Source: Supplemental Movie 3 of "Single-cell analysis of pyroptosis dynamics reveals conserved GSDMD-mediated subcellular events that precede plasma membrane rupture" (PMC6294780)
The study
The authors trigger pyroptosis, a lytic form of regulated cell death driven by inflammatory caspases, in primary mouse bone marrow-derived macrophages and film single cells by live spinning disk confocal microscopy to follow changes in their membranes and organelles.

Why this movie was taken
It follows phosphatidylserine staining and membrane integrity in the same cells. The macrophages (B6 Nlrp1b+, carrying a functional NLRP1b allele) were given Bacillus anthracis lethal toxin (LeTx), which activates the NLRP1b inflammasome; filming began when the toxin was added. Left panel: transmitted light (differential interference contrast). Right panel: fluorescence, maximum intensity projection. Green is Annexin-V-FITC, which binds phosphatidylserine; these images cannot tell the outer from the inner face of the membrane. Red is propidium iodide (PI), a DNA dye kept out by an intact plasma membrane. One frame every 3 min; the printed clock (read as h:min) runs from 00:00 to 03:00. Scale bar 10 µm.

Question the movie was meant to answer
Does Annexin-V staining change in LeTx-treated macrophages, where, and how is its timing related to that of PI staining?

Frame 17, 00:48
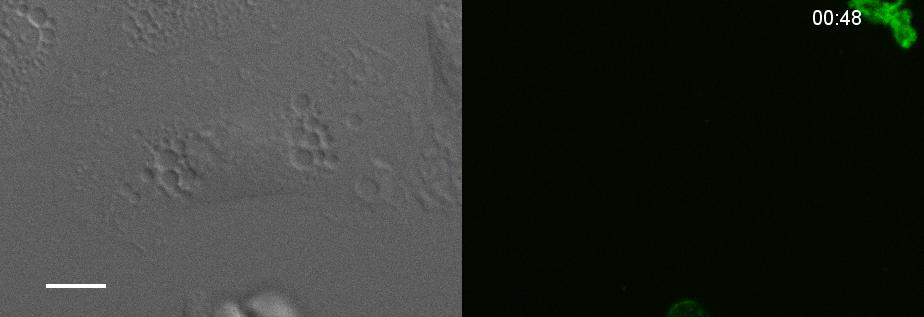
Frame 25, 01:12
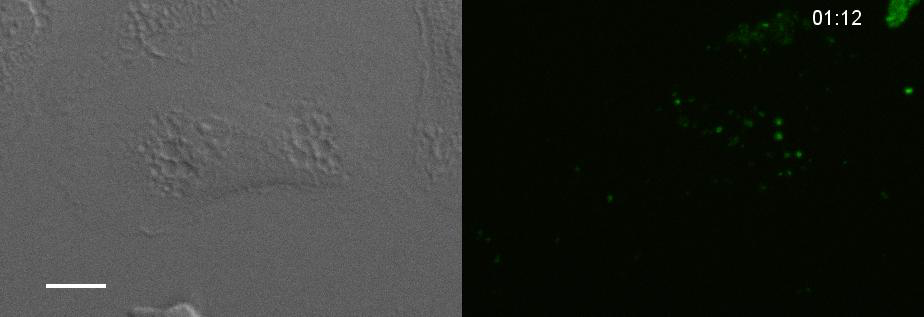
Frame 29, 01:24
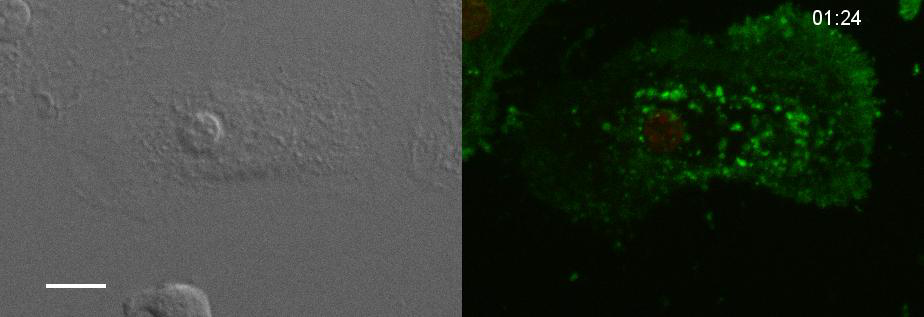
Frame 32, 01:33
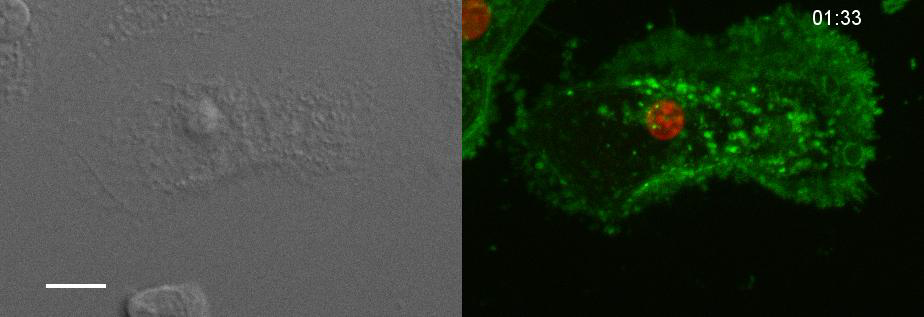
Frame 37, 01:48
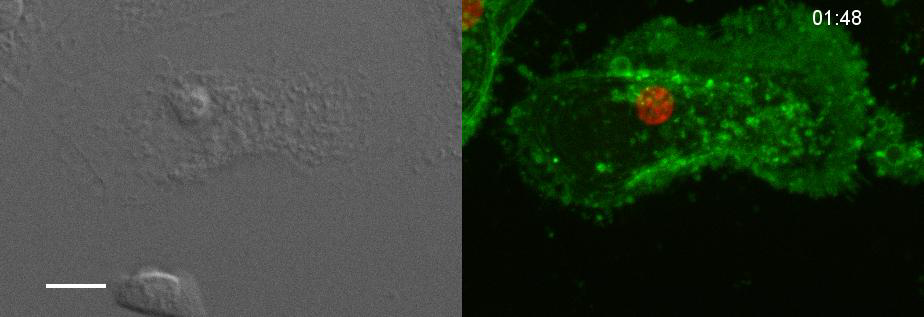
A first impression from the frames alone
Focal Annexin-V puncta appear about 10 min before detectable PI entry. Seen: spots appear at 01:09, number dozens by 01:12 and brighten to 01:18 with no PI. Nuclear PI and diffuse Annexin-V appear at 01:21, and the vacuole clusters collapse between 01:18 and 01:21. Known: PI is much smaller than Annexin-V, so a hole admitting Annexin-V should also admit PI. Inference: phosphatidylserine becomes accessible locally before lysis, perhaps by calcium-driven scrambling near the first gasdermin D pores or repair sites. The focal pattern, rather than a uniform rim, is the unexplained part. One complete cell shows it.

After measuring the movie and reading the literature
Lipid-stain dots precede dye entry in one macrophage
In one of three dying macrophages that could be judged in this movie, dots of a stain for the membrane lipid phosphatidylserine appear about 9-12 minutes before a DNA dye clearly gets in, a delay the authors already measured and illustrated with this same cell.

A macrophage given anthrax lethal toxin dies by pyroptosis; the movie asks whether phosphatidylserine becomes stainable before the membrane lets a DNA dye in. First, the limits: no movie pairs Annexin-V with calcium, gasdermin D loss, scramblase or repair block, or an inside/outside control, so the proposed cause could not be tested.

The observation holds for the central cell, 1 of 3 judgeable cells. Annexin-V spots rise from none or one to 7 at 01:09, 30 at 01:12 and 53 at 01:18, and a patch on the thin margin brightens with them. Nuclear propidium iodide is unmistakable at 01:21, with widespread diffuse Annexin-V, vacuole collapse and nuclear rounding. It is absent at 01:09. At 01:12-01:18 the nucleus reads 0.3-0.6 grey level above control; matching for green removes this at 01:12 and 01:15 but not at 01:18. Compressed video cannot settle so small a signal.

The timing is the paper's own result: about 9-12 minutes over 18 cells, and this cell, spots and patch included, is Figure 2a. Single-cell leads run from none to 15 minutes. The passages I read do not discuss why the first signal is spotted.

The spotted phase is not general. The bottom cell turns PI-positive at 02:15 with diffuse Annexin-V in the same frame and no fixed spots before it. The cropped left neighbour shows diffuse staining without spots. One FlaTox cell in Movie 5 carries early spots, but beside a stained neighbour. Mock cells stay clean.

The reader's size argument makes leakage unlikely at 01:09, less securely later. Scrambling near pores or repair sites fits the paper's calcium signal 12-15 minutes before PI in other cells, but nothing here places spots at pores. A mundane rival is untested: macrophages may swallow Annexin-V-FITC, acid dims FITC, and lysosomes lose acidity 6-9 minutes before rupture. The margin patch argues against this as the whole story. Debris also drifts past, and only two of four frame-to-frame comparisons track spots above chance, so settling vesicles are not excluded. Widths near 0.9 µm suit blebs, vesicles or endosomes.

Electroporation gives the nearest outside parallel: calcium-dependent Annexin-V puncta identified as extracellular vesicles. TMEM16F is tied to gasdermin-induced death without spatial data.

Verdict: real, already reported and shown by the authors; the untested remainder is a focal pattern in one cell. A pH-insensitive Annexin-V added late, with optical sections and a calcium reporter, would separate surface exposure from swallowed probe.

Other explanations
1. Endocytosed Annexin-V-FITC brightening as lysosomes lose acidity (about 20%). Acid dims FITC (established knowledge). For: LysoTracker falls 6-9 min before rupture; spots are perinuclear and micron-sized; DIC shows vacuoles. Against: the thin-margin patch rises together with them, and no dim precursor spots are seen, though a display threshold could hide them. Not tested directly.
2. PS-positive vesicles or debris from other dying cells (about 15%). For: debris drifts through the field; Movie 5 puncta begin beside a positive neighbour; some spots do not match between frames. Against: dozens arise on one cell body and one margin patch within two or three frames, while the substrate region holds 0-2 spots in frames 24-27 (6-7 from frame 28).
3. Annexin-V entering through early holes to inner-leaflet or organelle PS (about 10%). Against: PI is far smaller and absent at 01:09. For: the sub-grey-level red excess at 01:12-01:18 leaves small PI entry open, most of all at 01:18.
4. Compression, bleed-through, focus or splice artefact (under 5%) for the green spots: they are bright (peak 105-208 of 255, frames 25-27) and appear in the paper's own figure.

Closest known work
Nearest: PMC6294780 (source, opened): same cell, same lead over PI, puncta visible in Fig. 2a. What is left as new is only the remark that the first signal is punctate, in 1 of 3 cells here.
PMC13236760 (opened by keyword): calcium-dependent Annexin-V 'freckles' after electroporation, identified as about 200-nm extracellular vesicles. Same: punctate PS with membrane permeabilisation. Differs: HEK293 cells, electric pulses, TIRF, uniform FWHM of about 0.35 µm against 0.5-1.5 µm here (resolution differs).
PMC5833444 (opened by keyword): TMEM16F supports gasdermin-D-induced death, and calcium-induced PS exposure needs it in HAP1 cells; flow cytometry, no spatial data.
PMC5501695 (opened, keywords gave no match; abstract only): necroptotic cells expose PS and release vesicles; a different pathway.
PMC5682879 and PMC10611922 (opened by keyword): no match for Annexin or phosphatidylserine.
PMC9592600 (abstract only, not opened): ESCRT-III removes gasdermin pores.

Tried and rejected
Early PI entry: fixed discs show a small excess at frames 25-27; green matching removes it at 25-26, not at 27. Low-green nuclear pixels give 4.73 vs 4.62, 4.83 vs 4.51, 5.15 vs 4.70 at frames 25-27, again a slight excess; too few pixels remain at 28. Movie 5 likewise has a 0.1-0.4 grey-level red rise in several frames from 01:12 before clear PI at 01:45, uninterpreted. Tracking is weak. Spots against DIC vacuoles: no clear one-to-one match by eye, not quantified. Lysosomal origin: Movie 9 LysoTracker puncta, seen in sampled frames only, are compatible but from another cell. Movie 13 (single-plane membrane stain) could not identify the spots. The nuclear disc in a check was misplaced; a check replaces it. My first draft called the spots stable and gave 29-42% persistence; that left out the 0% and 15% intervals and is corrected.

